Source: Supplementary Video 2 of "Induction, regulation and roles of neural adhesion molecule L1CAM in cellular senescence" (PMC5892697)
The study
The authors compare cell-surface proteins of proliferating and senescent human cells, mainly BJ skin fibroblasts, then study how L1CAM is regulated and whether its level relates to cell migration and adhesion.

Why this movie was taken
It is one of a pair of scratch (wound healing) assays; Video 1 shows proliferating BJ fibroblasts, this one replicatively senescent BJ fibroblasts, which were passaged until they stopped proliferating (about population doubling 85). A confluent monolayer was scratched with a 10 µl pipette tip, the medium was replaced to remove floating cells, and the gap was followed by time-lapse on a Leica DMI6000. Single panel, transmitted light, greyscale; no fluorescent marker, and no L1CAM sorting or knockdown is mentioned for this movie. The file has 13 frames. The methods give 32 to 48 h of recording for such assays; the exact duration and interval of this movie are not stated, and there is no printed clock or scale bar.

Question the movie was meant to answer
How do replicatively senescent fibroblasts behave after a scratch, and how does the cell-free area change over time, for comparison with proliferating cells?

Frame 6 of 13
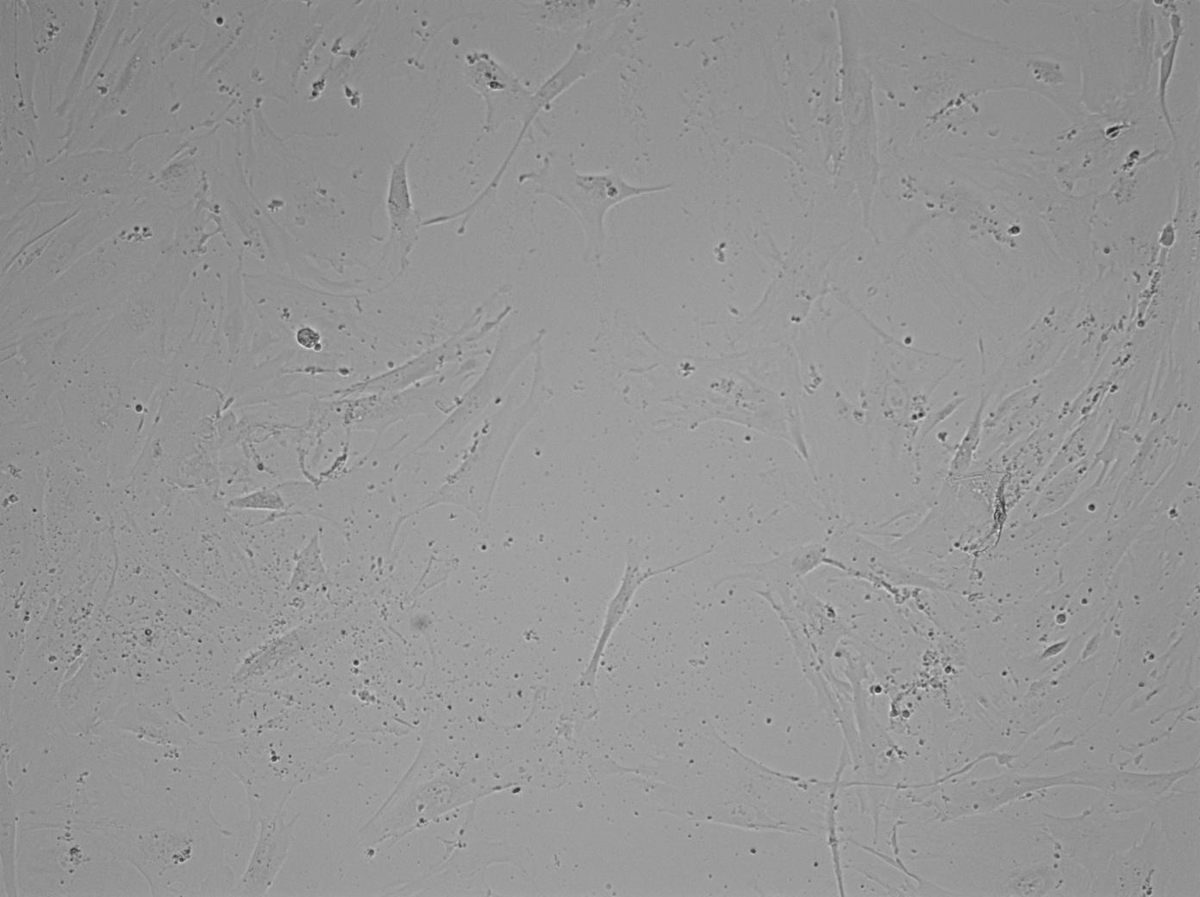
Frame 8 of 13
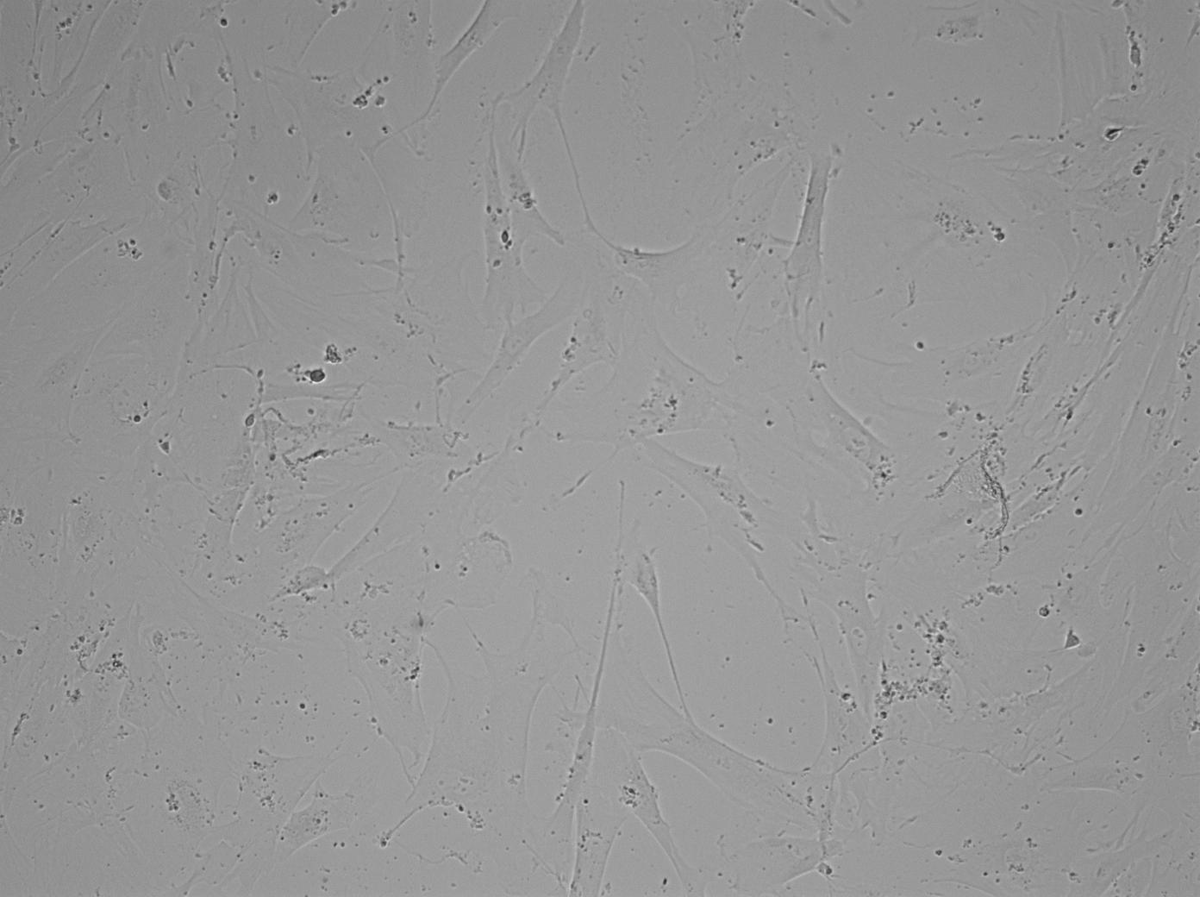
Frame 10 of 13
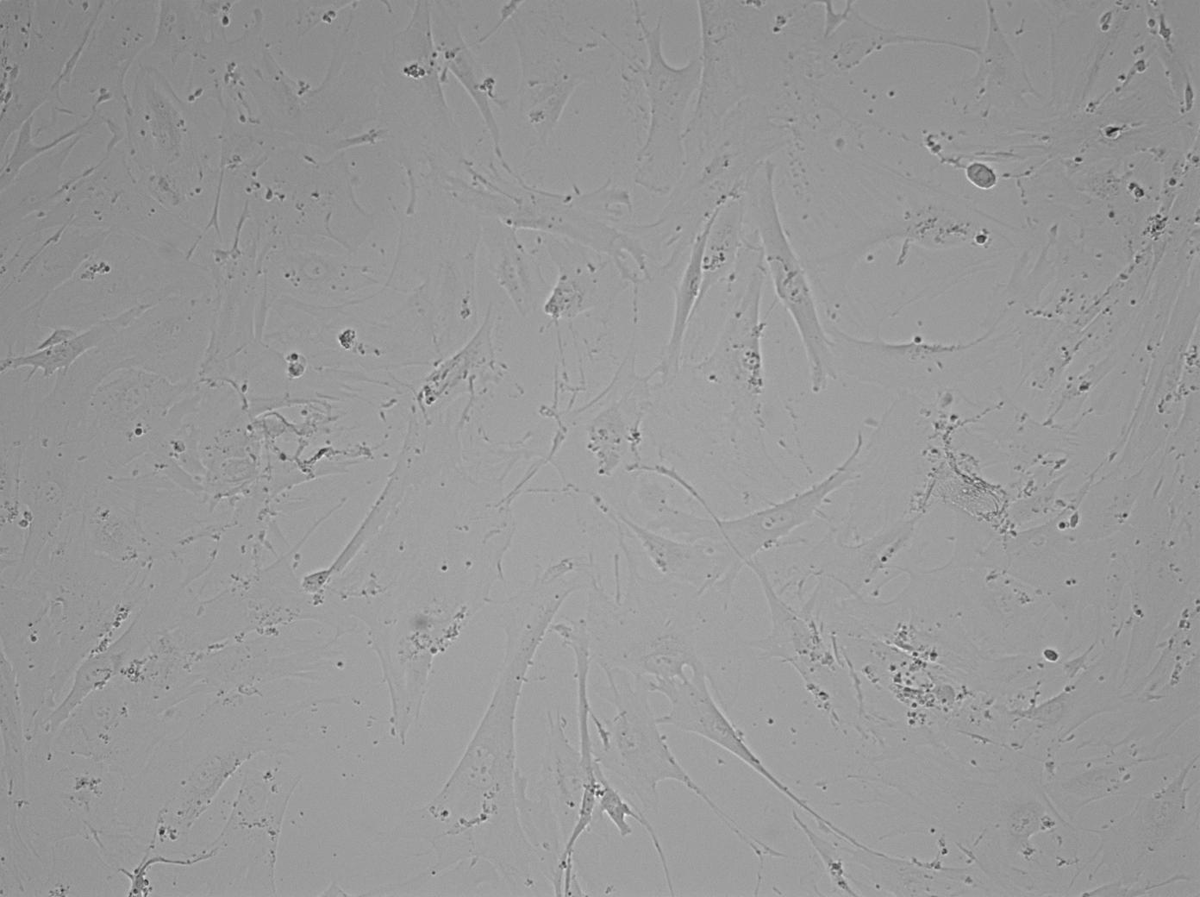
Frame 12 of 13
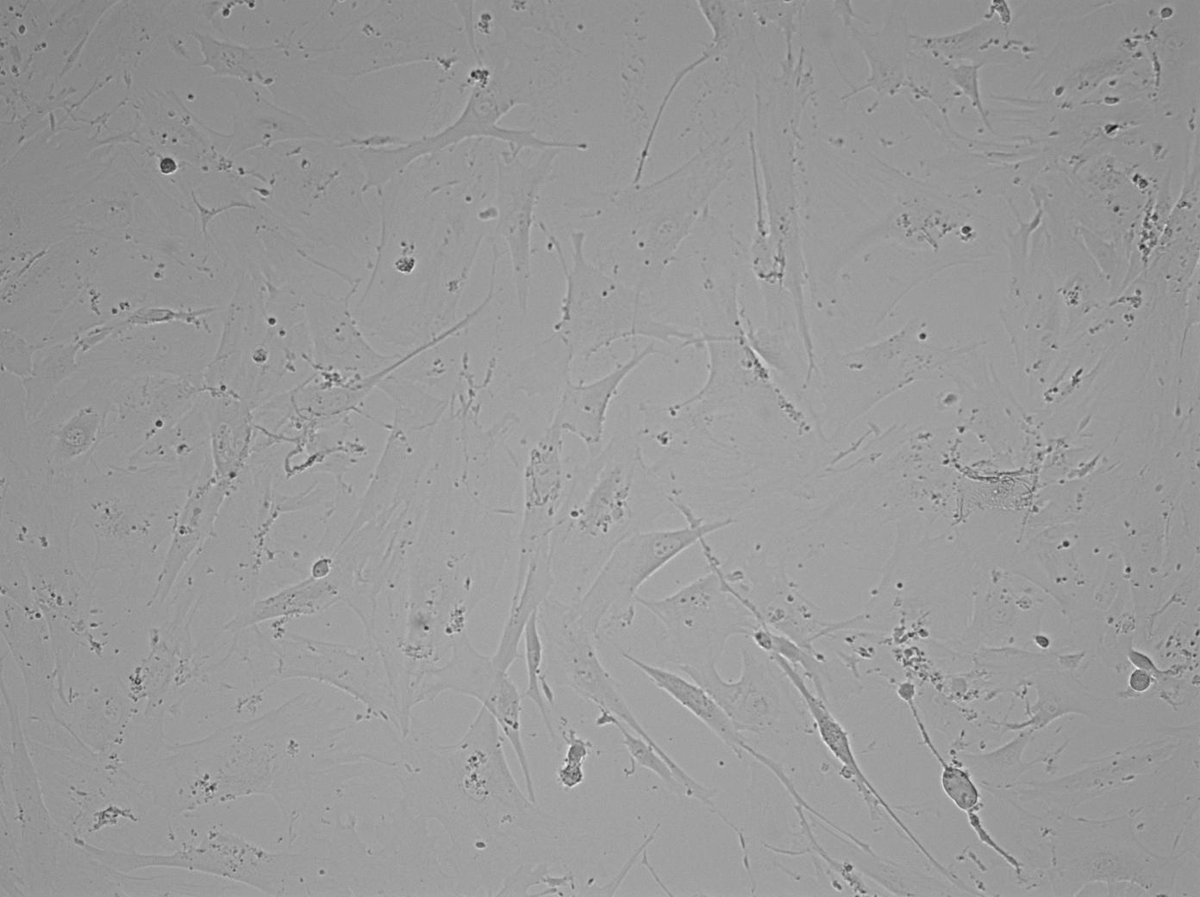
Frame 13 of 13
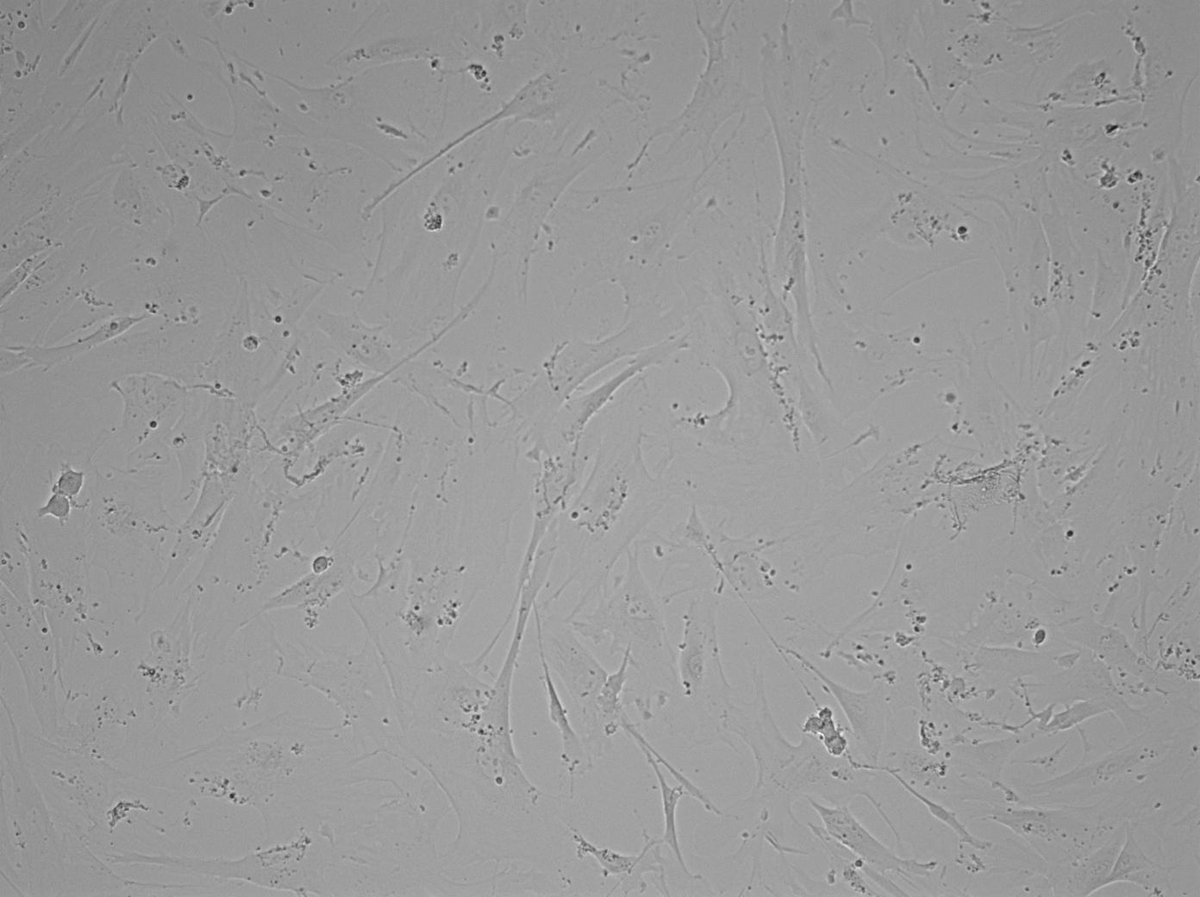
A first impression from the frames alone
Smooth rounding on tethers appears only late, as if a residual cycling subset entered mitosis as a wave. Seen: in frames 1 to 9 no spread cell is seen to become a smooth, tethered round or oval body. The one round cell there is round from the start and later fragments. From frame 10 such bodies appear at several sites, each for one frame, and spread cells lie at the earlier sites afterwards. Known: scratching frees space and the medium was replaced, and both can push non-senescent fibroblasts into the cycle, with mitosis following after a lag. Inference: the late cluster could be a first mitotic wave of a minority that had not arrested. If the 13 frames span the 32 to 48 h given in the methods, frame 10 falls at about 24 to 36 h, which would fit, but the interval is not stated. Against this, interphase cells that lose adhesion also round on retraction fibres, and late medium exhaustion or light stress could do this to many cells at once. It matters because any division would add cells to a closure meant to be migration only.

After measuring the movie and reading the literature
A "senescent" fibroblast culture probably still contains dividing cells
In one scratch-assay movie of fibroblasts said to have stopped dividing, cells round up at five sites in the last four of 13 frames and one of the five looks like a cell that has just split in two, which suggests a few leftover dividing cells but does not show a scratch-triggered wave.

First, what is missing: no chromatin or cell-cycle marker, division-blocked culture, unscratched well or short interval exists for this movie. Mitosis is therefore inferred from shape, and the proposed trigger is untested.

The movie shows replicatively senescent BJ fibroblasts filling a scratch. The first reader noticed smooth, tethered round cells only from frame 10 and proposed a mitotic wave of cells that had not arrested.

The observation holds. Smooth rounded bodies appear at 0 sites in frames 1-9 and 5 sites in frames 10-13. Every frame was inspected, and a detector that finds the one free round cell in frames 1-6 finds no such body before frame 10.

The five are not all one thing. One, the frame 13 pair, has direct support for division: two touching smooth bodies (479 and 391 px) where one condensed single-nucleus cell lay a frame earlier, the only cell seen to disappear nearby. A second, the frame 11 sphere on beaded fibres, gives way to thin spread cells. Three are unresolved: I could not identify daughters for the frame 10 oval or the frame 12 sphere, and the large frame 12 oval is vacuolated with thick arms. Two further bodies in frames 12-13 are blebbing and look like dying cells. At least one true division is likely (0.85).

The word "wave" is not earned. Counting only the well-supported division, late-only timing has probability 0.31; counting two, 0.095; counting all five, 0.003, after the fact. Figure 7B plots sorted senescent cells at 13 points, 4 h apart, so each frame probably stands for 4 h and most mitoses would be missed; my attempt to check this clock from gap area failed. All five sites lie behind the original edges, and cells already bridge most of the gap by about frame 8, so these events cannot explain most of the closure; earlier unseen ones cannot be ruled out. The proliferating control shows round bodies early and late, against late-only timing, but is crowded with floating cells.

I found no report of these divisions in the paper, which credits proliferation only in young cells. Its supplement is compatible with a mixed culture but proves nothing. The nearest work I opened defines senescent BJ cultures as under 10% EdU-positive per day, so a residual cycling minority is already accepted; ageing cultures have been modelled as mixtures, and closure in senescent lung fibroblasts is reported as mainly migration.

What remains is one probable filmed division in one scratched senescent monolayer: a known kind of thing, and a caution that this culture may not have been wholly arrested.

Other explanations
1) Constant low rate of division with chance clustering. For: only 1-5 events; 4 h sampling would miss most mitoses; with 1-2 events late-only timing is unremarkable (0.31, 0.095). Against: 0 in nine frames, p 0.003 if all five count. About 0.45 for the timing.
2) Late stress or death rounding. For: 2 blebbing bodies in frames 12-13; D vacuolated with thick arms. Against: smooth A, B and C; pair C. Likely for some bodies; about 0.12 as explanation of all.
3) Adhesion loss with re-spreading of interphase cells. For: spread cells at former sites A and B. Against: pair C. About 0.1 for all.
4) Loose cells landing. For: free round cell from frame 1; many floaters in Video 1; E leaves no clear trace in frame 13. Against: tethers on A, B and C. About 0.05 for all.
5) Wave triggered by scratch or medium. For: frame 10 would be 36 h. Against: 5 of 5 sites outside the gap, few events, Video 1 has round bodies early too, no unscratched control. About 0.15.
6) Early detection failure. For: frames 1-3 have lower contrast. Against: the round cell is detected in frames 1-6. About 0.05.

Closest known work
Nearest: PMC5770383 (opened, passages): BJ fibroblasts at replicative senescence, less than 10% incorporating EdU in 24 h, the majority arrested. Same cells and state; a residual DNA-synthesising minority is allowed for. Left as new: only one probable filmed division (1 of 5 sites) in a scratched senescent monolayer.
PMC3413708 (opened, passages): models ageing BJ cultures as mixtures of proliferating, arrested and senescent cells; no wounding.
PMC13328317 (opened, passages): closure in ageing lung fibroblasts; its "senescent" stage still doubles every 2-3 weeks, closure mainly by migration; no mitoses filmed in the passages read.
PMC8933007 (opened, passages): single-cell cell-cycle states on approach to senescence in WI-38; no wounding in the passages read.

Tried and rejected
A texture-based gap-area measure, meant to calibrate the clock against Figure 7B, saturated on debris (86% "closed" at frame 4 while the gap is plainly open); not used, so the 4 h interval has no independent check. Video 1 round-body counts as a mitotic rate: rejected for floaters and focus changes; taken at face value they go against late-only timing. One Video 1 pair considered as a positive control (frames 36-38) was ambiguous, and the frame 33-34 sphere-to-bilobed case has no tethers. The early round cell is not a mitosis: it persists and then fragments. A metaphase plate in A: ambiguous. Daughter pairs for A and E: sought, none identified. Searches for scratch-triggered mitosis in senescent fibroblasts gave no direct match.

